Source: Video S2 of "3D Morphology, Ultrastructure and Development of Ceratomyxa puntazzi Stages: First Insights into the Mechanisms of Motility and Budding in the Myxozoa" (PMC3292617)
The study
The authors use light, electron and confocal microscopy to study the form, contents, movement and multiplication of Ceratomyxa puntazzi, a myxozoan parasite living in the bile of the sharpsnout seabream, Diplodus puntazzo.

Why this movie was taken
It is part of the description of live, pear-shaped (pyriform) stages. Fresh bile was coverslipped and viewed by Nomarski differential interference contrast with a 100× objective; a Leica DFC295 camera recorded the video. The parasite is a wild isolate with no fluorescent marker. The stain is 1% neutral red, a vital dye that generally colours acidic compartments pink to red. The paper names refractive granules, vacuoles, a hyaline area, thin filopodia and a cytoplasmic extension in such stages. Single panel; no clock or scale bar; pyriform stages are about 10–35 µm long. Frame interval is not stated. The first frame looks almost uncoloured and the last pinkish, so the file may join more than one clip or parasite.

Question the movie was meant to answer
How are the vacuoles and refractive granules arranged inside a living pyriform stage, and how does the stage behave?

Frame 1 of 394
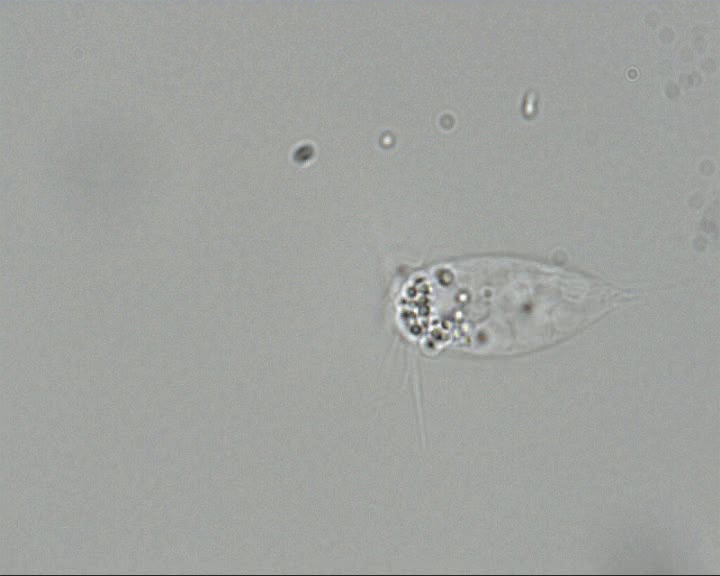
This is a living pyriform stage of *Ceratomyxa puntazzi*, a myxozoan (a highly reduced, parasitic cnidarian) that lives free in the bile of its fish host. Myxozoans develop cell-in-cell, an outer primary cell carrying secondary cells that eventually produce spores. Reviews of myxozoan movement credit *C. puntazzi* with exploratory filopodia and an advancing leading edge, driven by the actin cytoskeleton of the primary cell (PMC6843538). Neutral red enters living cells and is trapped where the interior is acidic, so this movie can probe which compartments are acidic, where the granules lie, and how the cell behaves.

The parasite is already strongly polarised. Its refractive granules crowd into the blunt end, with a few larger vesicles just behind them. Fine filopodia project from this end, one much longer than the rest, and the opposite end tapers into a thin cytoplasmic extension. In the authors' other clips of active stages the blunt, filopodia-bearing end is the anterior one. The rest of the body looks clear, but its faint internal outlines are probably large vacuoles: the same parasite, seen in better focus at the end of Video S1, is packed there with big rounded to polygonal compartments. A few vesicles look dusky without any convincing dye colour, and this parasite is probably unstained. One frame cannot show its direction of travel.

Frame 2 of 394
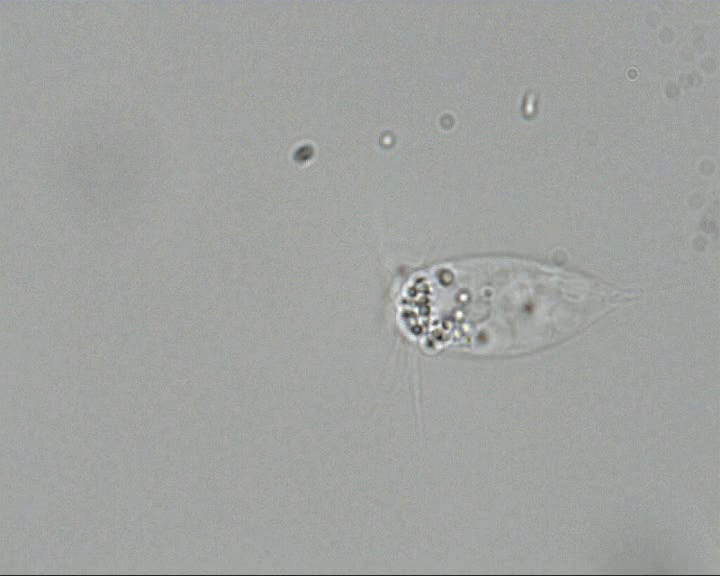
The parasite holds its shape and position over this single frame step, with no travel, swelling or contraction. Its granules keep the same neighbours in the blunt end, and the larger vesicles behind them stay in place, so there is no sign of cytoplasm streaming fast enough to rearrange them between consecutive frames. The slight differences among the granules are too small to separate from frame-to-frame noise. They could be gripped by cytoskeleton or simply packed together, and one step cannot tell these apart.

The long filopodium keeps its base and direction. Its tip and the thin end of the cytoplasmic extension look fainter, but structures this fine are easily lost to focus or compression, so I would not call this retraction; in Video S1 this same parasite visibly lengthens and redirects its filopodia over tens of frames, so stillness here only reflects the brevity of the step. The few dusky vesicles, including one in the clear mid-body, have not darkened. The mid-body one is equally dark throughout the Video S1 clip, whose cell shows no dye colour, so it is no evidence of acidic dye uptake.

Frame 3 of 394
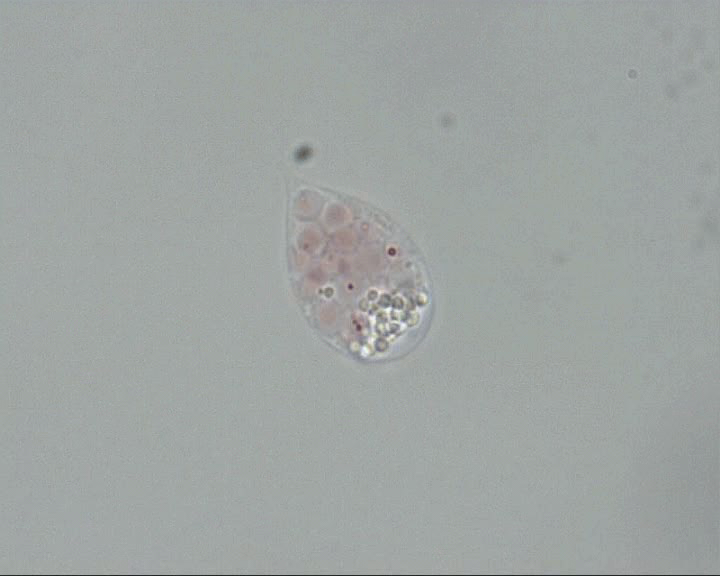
The movie has cut to a different recording, so the change in shape, orientation and contents is not a transformation within one frame step. The first two frames match the end of Video S1, an uncoloured clip, whereas this pyriform stage is clearly dyed. Large rounded vacuoles packed through the body toward the tapered end are pink, and a few small bodies are much darker red. Similar large compartments pack the unstained parasite in that other clip, so they are a normal feature of the stage rather than a product of the dye. Neutral red is probably trapped by protonation inside these acidic compartments, with the darkest bodies perhaps lysosome-like or simply more concentrated. Some large profiles could instead be secondary cells containing dye.

The refractive granules stay essentially unstained, so they are a separate, non-acidic compartment, perhaps storage material. Lipid is possible but unproven: in the authors' Nile red reconstruction (Video S3) the lipid droplets mostly pack the tapered half, away from the filopodia-bearing end. Here the granules cluster near the blunt end, behind a clear hyaline rim. An actin-rich cortex could exclude organelles there, as in many amoeboid cells, but actin is not labelled here. No filopodia are evident, and motion cannot yet be judged.

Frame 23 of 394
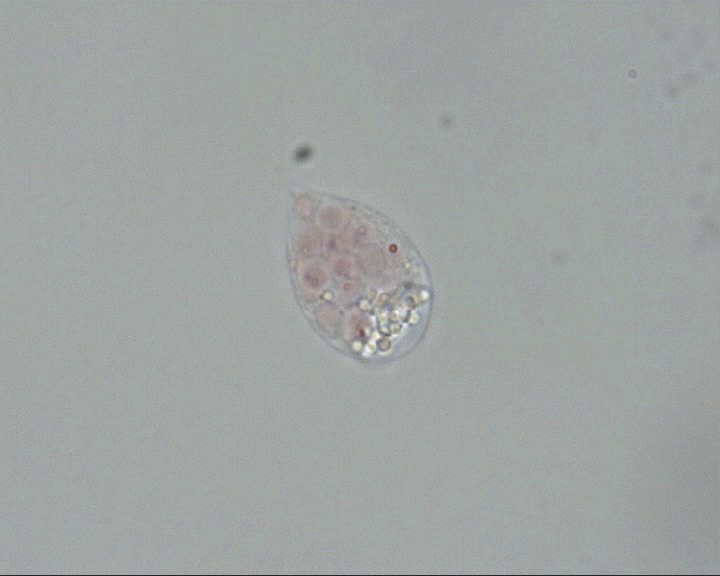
The parasite stays in place and keeps its internal zoning: pink vacuoles fill the body toward the tapered end, unstained refractive granules are massed at the blunt end, and the hyaline rim beyond them remains free of organelles. The granules and dark red bodies largely keep their neighbours, so this stage shows no streaming or mixing strong enough to disperse them. Crowding or cytoskeletal anchoring could each hold them there.

The granules turn bright and the red bodies become ringed mainly because the focal plane shifts, so this is not a change in dye content or acidity. The new plane shows that the vacuoles are stacked in depth, with darker spots overlying or lying inside some of them, and that a few small granules sit apart from the main mass along the flank. Overall pinkness does not clearly rise, suggesting that most dye loading preceded this clip. The tapered tip looks shorter, but it is too faint to call a retraction.

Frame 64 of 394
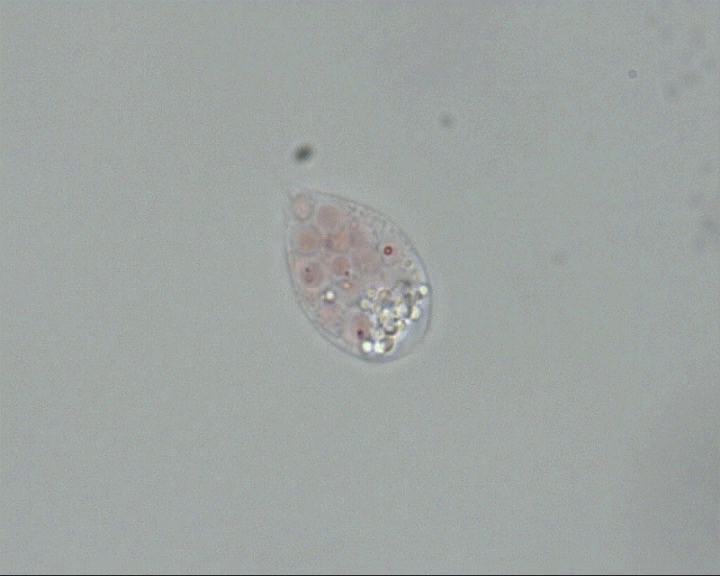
The parasite is turning slowly in place while its contents shift a little inside it. Its long axis swings about 4° over the interval, tapered end one way and blunt end the other, with no clear travel and no lasting shape change. Two refractive granules at the flank edge of the blunt-end cluster appear to move about one granule diameter toward the pole and close up on a neighbour. Part of this is the turn carrying them round; relative to the body they move roughly half a diameter. The most heavily stained body also drifts slightly inward from the opposite flank. This qualifies my earlier picture of fixed organelles: the zones persist, but the granules within them can be displaced.

Gentle cytoplasmic flow or cortical contraction could push them, or the cell may be rolling slightly about its long axis as well as turning; further focus change makes these hard to separate. Small dark spots in and near the vacuoles also appear or change places, perhaps moving in vacuolar fluid or coming into focus. The vacuoles stay separate, without visible fusion or further dye uptake, and the hyaline area remains organelle-free.

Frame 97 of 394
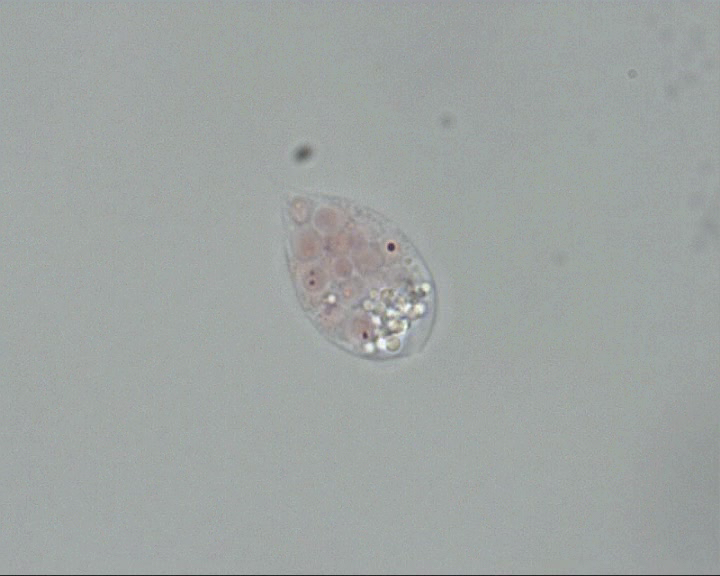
The parasite is now remodelling its blunt end. The hyaline border bulges slightly outward near the pole, by about a third of a granule diameter, widening the clear gap in front of the granules, while the adjoining margin pulls in a little and the smooth cap becomes angular. This builds gradually, mostly in the second half of the interval, and is still present at its end. Cortical contraction that pushes clear cytoplasm outward is a plausible cause: in another myxozoan, *Ceratonova shasta*, blebs are attributed to hydrostatic pressure from an actomyosin cortex (PMC6843538). A slight roll of the body could produce part of the same change, and no filopodium is evident.

The slow turn in place continues by about 3°, and the granules simply ride with it; relative to the body they hold position, and none enters the hyaline zone. The cap therefore deforms without dragging its granules along. The stained vacuoles stay separate. The most heavily stained body flips from ringed to dark and back before staying dark, which is a focus effect rather than new acidification or dye uptake.

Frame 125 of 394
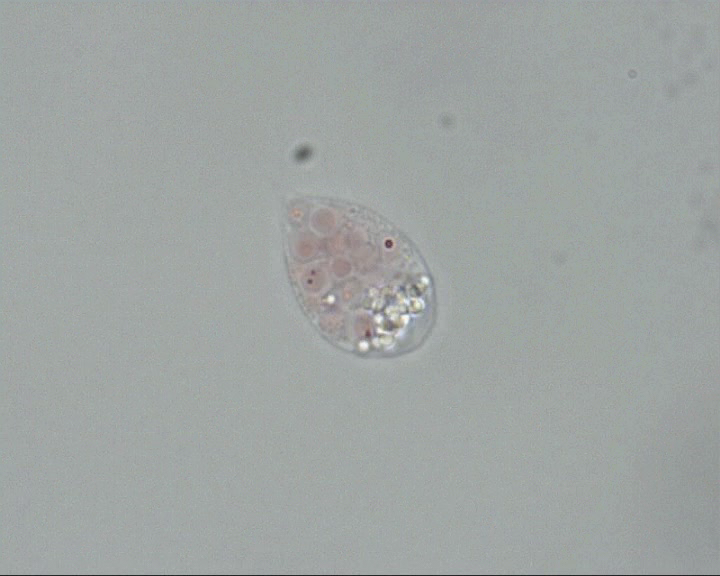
The parasite is smoothing its blunt end again: the angular margin rounds out over roughly the first half of the interval, so that deformation was temporary. The hyaline area then forms a broader, clear crescent beneath the rounded edge. The refractive granules nearest the pole draw back slightly toward the body and close ranks, mostly late in the interval. Local cortical contraction and relaxation, with clear cytoplasm flowing into the cap, could explain this order of events. A small roll or focus change remains possible, particularly as many granules change brightness together at the end.

The cell keeps turning slowly in the same direction, by another 2° or so, but makes no net progress and shows no filopodium, so this shape change does not amount to locomotion here. The paired dark spots inside one stained vacuole stay together but tilt slightly relative to each other, perhaps jostling in vacuolar fluid. The vacuoles remain separate and no pinker, with no evidence of fusion or further acidic dye uptake.

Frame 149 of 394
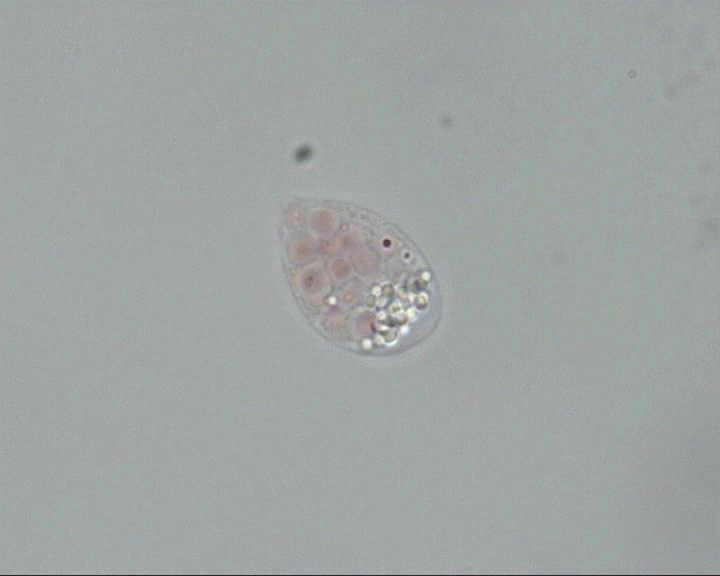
The parasite is deforming its blunt end again: the clear cap swells outward on the flank beside the outermost granules, by about half a granule diameter, forming a low shoulder midway through the interval that then blends into a broader, smooth crescent. The return of a bulge at the same end, now displaced from the pole toward one flank, suggests repeated, local remodelling of the cortex, probably by actin-based contraction with clear cytoplasm flowing into the yielding region. Slight rolling could contribute. Granules at the cluster's edges shift a little with the advancing margin but stay out of the hyaline area. No filopodium appears and the cell does not travel, though it goes on turning in place, by nearly 4°.

The granules turn dark-rimmed and the most heavily stained body goes from dark to ringed to dark as focus shifts, which probably also reveals a small dark body near that flank. Only one of the paired vacuolar spots is now distinct; this could be movement in depth as easily as merging. The stained vacuoles remain separate and no pinker.

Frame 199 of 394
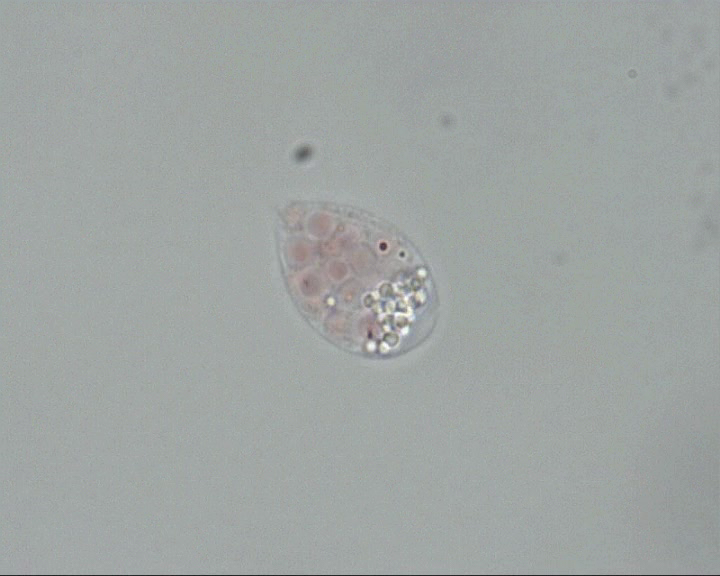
The parasite is still remodelling its blunt end. The clear cap swells into a stepped shoulder about midway through the interval, then subsides to a weak angle. This recurrence strengthens the case for repeated cortical contraction and yielding, though actin's role here remains an inference.

The slow turn in place continues through the first half of the interval, by about 4°, and then stops. It carries granules on opposite flanks in opposite senses: the outermost granule beside the cap slips back from the pole while one at the far flank edge comes forward. The turn accounts for about half of these shifts. What remains is only about a quarter of a granule diameter on each side, which a slight roll or weak internal flow could explain, so strong shear inside the cell is not needed. The hyaline area still excludes the granules.

In the stained vacuole beside the granule mass, a dark spot shifts toward the cell margin, probably jostling in vacuolar fluid or changing depth. The vacuoles neither fuse nor redden. No filopodia are visible and there is no convincing travel.

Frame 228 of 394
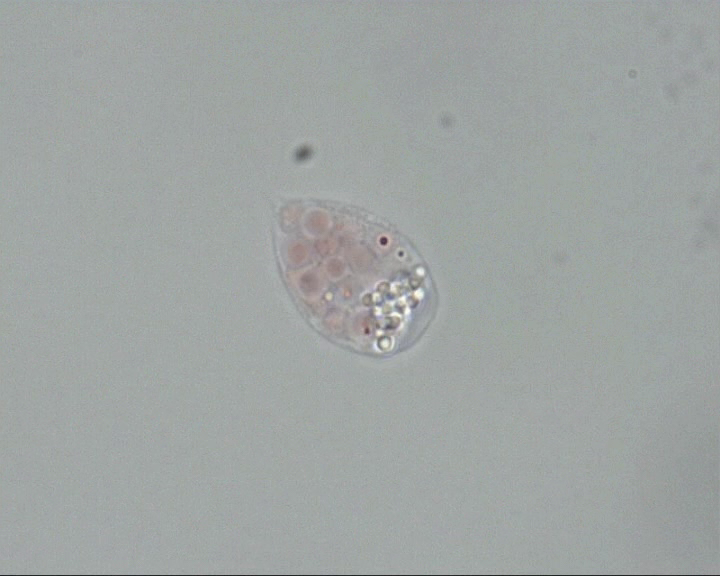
The parasite is rearranging refractive granules at the edge of its cluster, next to the stained vacuole that holds a dark spot. One of two bright granules there fades almost in place over the second half of the interval and is gone by the end. Meanwhile, a neighbouring granule comes to lie over or beside its place as a single ringed granule. Movement in depth is the likeliest explanation, because the fading granule never travels to a partner as fusion would require. Overlap and focus change could account for the ringed profile.

The most heavily stained body drifts toward its own flank margin by about half a granule diameter, while its small dark neighbour stays put, so the organelles move partly independently. Slow cytoplasmic flow fits this, though slight rolling would shift structures at different depths unequally.

The hyaline cap sharpens to a weak angle, then rounds into a clear crescent, continuing its reversible deformation. The turn remains halted, no filopodia are visible, and the body's tiny shift is too small to tell from stage drift. The vacuoles stay separate; their crisper rims reflect focus, not new dye uptake.

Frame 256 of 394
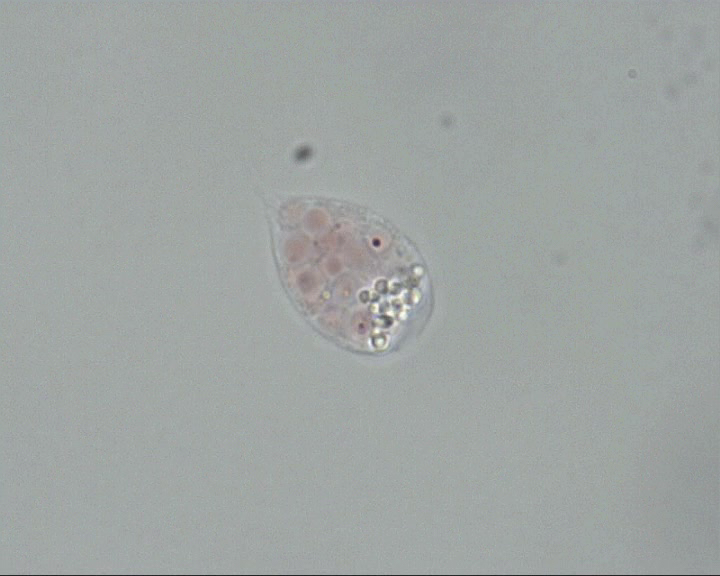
The parasite shifts slightly as a whole toward its tapered end and swings back by about 1°, and a fine cytoplasmic extension is now visible beyond the tip. The blunt margin and flank granules seem to move more than the vacuoles, but once the small back-swing is allowed for, the cap and granules keep their distance from the rest of the contents, so nothing shows the cell shortening. The shift could be weak movement or stage drift, because no object fixed to the slide is in view. The extension emerges gradually in the second half of the interval, and refocusing could reveal a pre-existing process. The hyaline cap briefly becomes angular, then rounds again, still free of granules.

The most heavily stained body moves inward, and now appears enclosed in a paler pink, rounded profile. Spots also lie inside two other stained profiles, suggesting dense, dye-rich inclusions within larger acidic vacuoles, although dye-containing secondary cells remain possible. Its small dark neighbour fades while other dark spots appear among the vacuoles, probably through movement in depth or refocusing rather than loss and formation of acidic bodies.

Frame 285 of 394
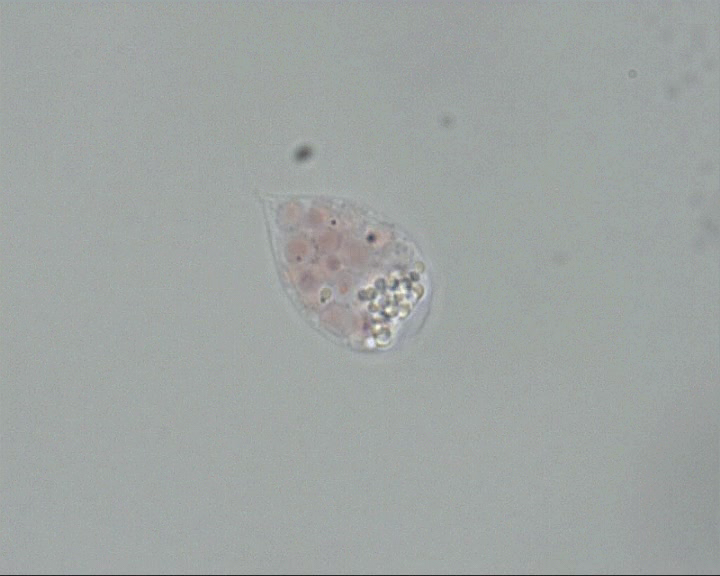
The parasite itself changes little; what changes most is the depth in focus. Around the middle of the interval a bright body reappears beside the large ringed granule at the flank, in the same place within the cell where one had faded earlier. This supports my reading that granules there overlapped in depth rather than fused. Among the vacuoles, a small unstained granule becomes larger and ringed with a dark spot beside it, the same pairing this parasite showed in the same place when its clip began. The dark spot in the stained vacuole by the cluster blurs while other dark spots sharpen. All of this fits a focal plane returning close to its starting depth, rather than streaming or new acidification, since overall pinkness does not rise.

The most heavily stained body moves from the middle of its pink profile to the edge, on the tapered side. It could be drifting inside an acidic vacuole, but it may only have overlain one, so my enclosure reading is weaker. The hyaline cap remains granule-free, the fine extension persists, and there is little net travel or turning.

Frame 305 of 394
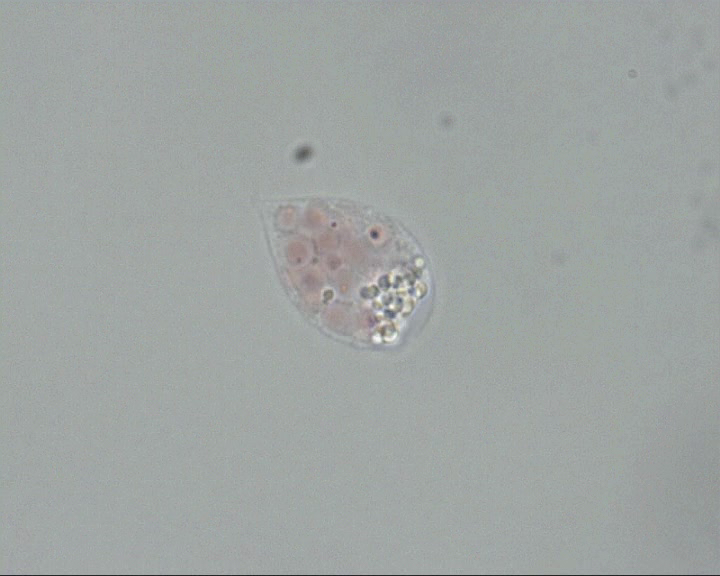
The parasite is turning in place again after its pause. Its tapered end swings one way while its blunt end swings the other, by about 3° through the interval, in the same direction as before. With no filopodia visible its cause is unclear. Changes in cortical shape pushing against the coverslip or bile could produce it, but so could weak fluid drift.

The turn explains most of what moves inside. Once it is removed, the bright and ringed granules at the flank shift by no more than about a third of a granule diameter, so any internal flow or roll is weak.

The most heavily stained body passes from the edge of its pink profile to well inside it, mostly in the second half, and ends with a pale pink surround. This makes an inclusion moving within a larger acidic vacuole more plausible again, although overlap in depth remains possible. The hyaline cap smooths into a granule-free crescent. Some granules brighten and others darken with focus, and the vacuoles neither fuse nor visibly take up more dye.

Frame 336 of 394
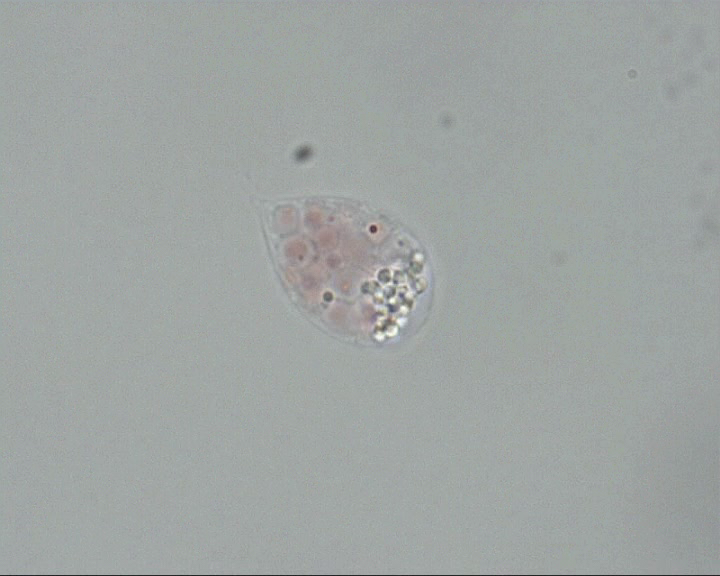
The parasite keeps turning slowly in place in the same direction, by about 2°, its blunt end swinging one way and its tapered end slightly the other. Most granules and vacuoles follow this turn together, so it accounts for more of their displacement here than internal flow does. Its cause remains unresolved between active force and weak fluid drift.

The hyaline cap becomes faintly angular midway, then rounds into a broader crescent beside the flank granules, still free of organelles. This reversible deformation again fits local cortical contraction and yielding. The fine cytoplasmic extension is easier to follow beyond the tapered tip, though focus could explain that better than growth.

The most heavily stained body shifts to the edge of its pink profile again. Its repeated movement could be an inclusion drifting inside an acidic vacuole, but changing overlap in depth remains possible. A small greyish body sharpens in the cytoplasm between it and the granules, where its small dark neighbour lay before fading, so it is probably the same body coming back into focus. The stained vacuoles stay separate.

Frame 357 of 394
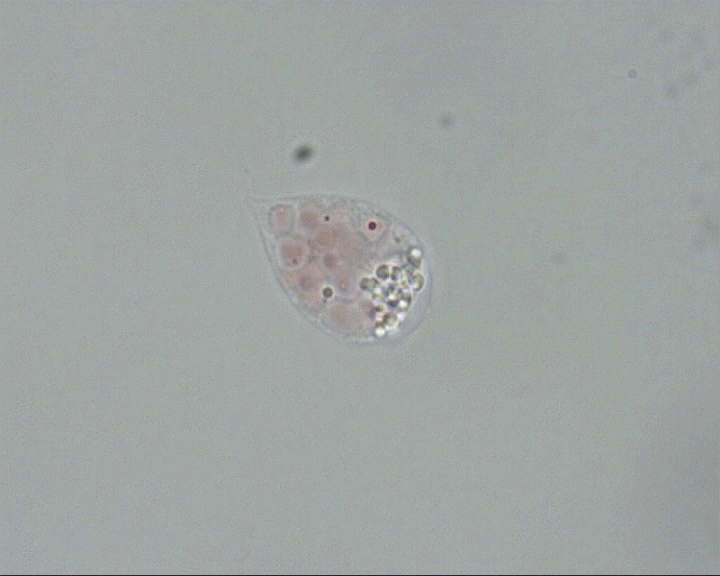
The parasite continues its slow turn in the same direction, by about 2°, and shifts slightly with its tapered end leading. The shift is small and gradual, about 2% of the body length, and the granules and vacuoles mostly ride along with it, so internal flow need not be strong. The fine extension remains visible beyond the tip, but nothing shows it pulling. In Video S1 the active stages lead with the filopodia-bearing blunt end, the opposite of this. Fluid drift or a moving stage is as good an explanation as active force, because no object fixed to the slide is in view.

The most heavily stained body now lies well inside its pale pink profile, whose angular border has become distinct. This strengthens the case for a dye-rich inclusion enclosed in a larger compartment, which could be an acidic vacuole or, given that defined border, possibly a secondary cell.

A small spot among the vacuoles darkens, fades and darkens again. That reversal fits movement in depth or refocusing rather than acidification. Granules along the flank also change between bright and ringed without clearly swapping neighbours. The hyaline crescent stays granule-free, and overall pinkness does not rise.

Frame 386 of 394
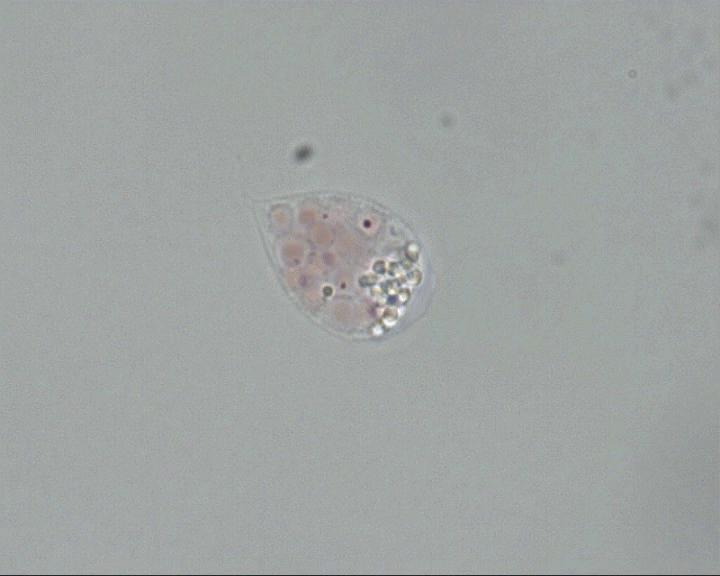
The parasite is reshaping its hyaline cap again. From just past the middle of the interval the pole advances slightly relative to the body, by about a fifth of a granule diameter, and a blunt corner forms and persists at the edge of the cap. The granules seem to draw back toward the tapered end, but they do so together with the rest of the body, which creeps and turns about 2°; within the cell they stay essentially where they were. The clear zone therefore widens mainly because its edge moves outward. Local cortical yielding filled by clear cytoplasm is a reasonable cause, although focus shifts at the same moment and a slight roll could add to it. No filopodia appear, and the creep cannot be told from stage drift.

A pale pink spot between the vacuoles and granules gradually turns dark red, while a dark spot nearer the tapered tip fades. The first spot was also dark, in the same place, when this parasite's clip began, so this is a body returning to focus rather than new acidification. The small greyish body shifts toward the flank margin and becomes elongated, probably through local flow or tilting. The most heavily stained body stays within its pale pink profile, supporting enclosure.

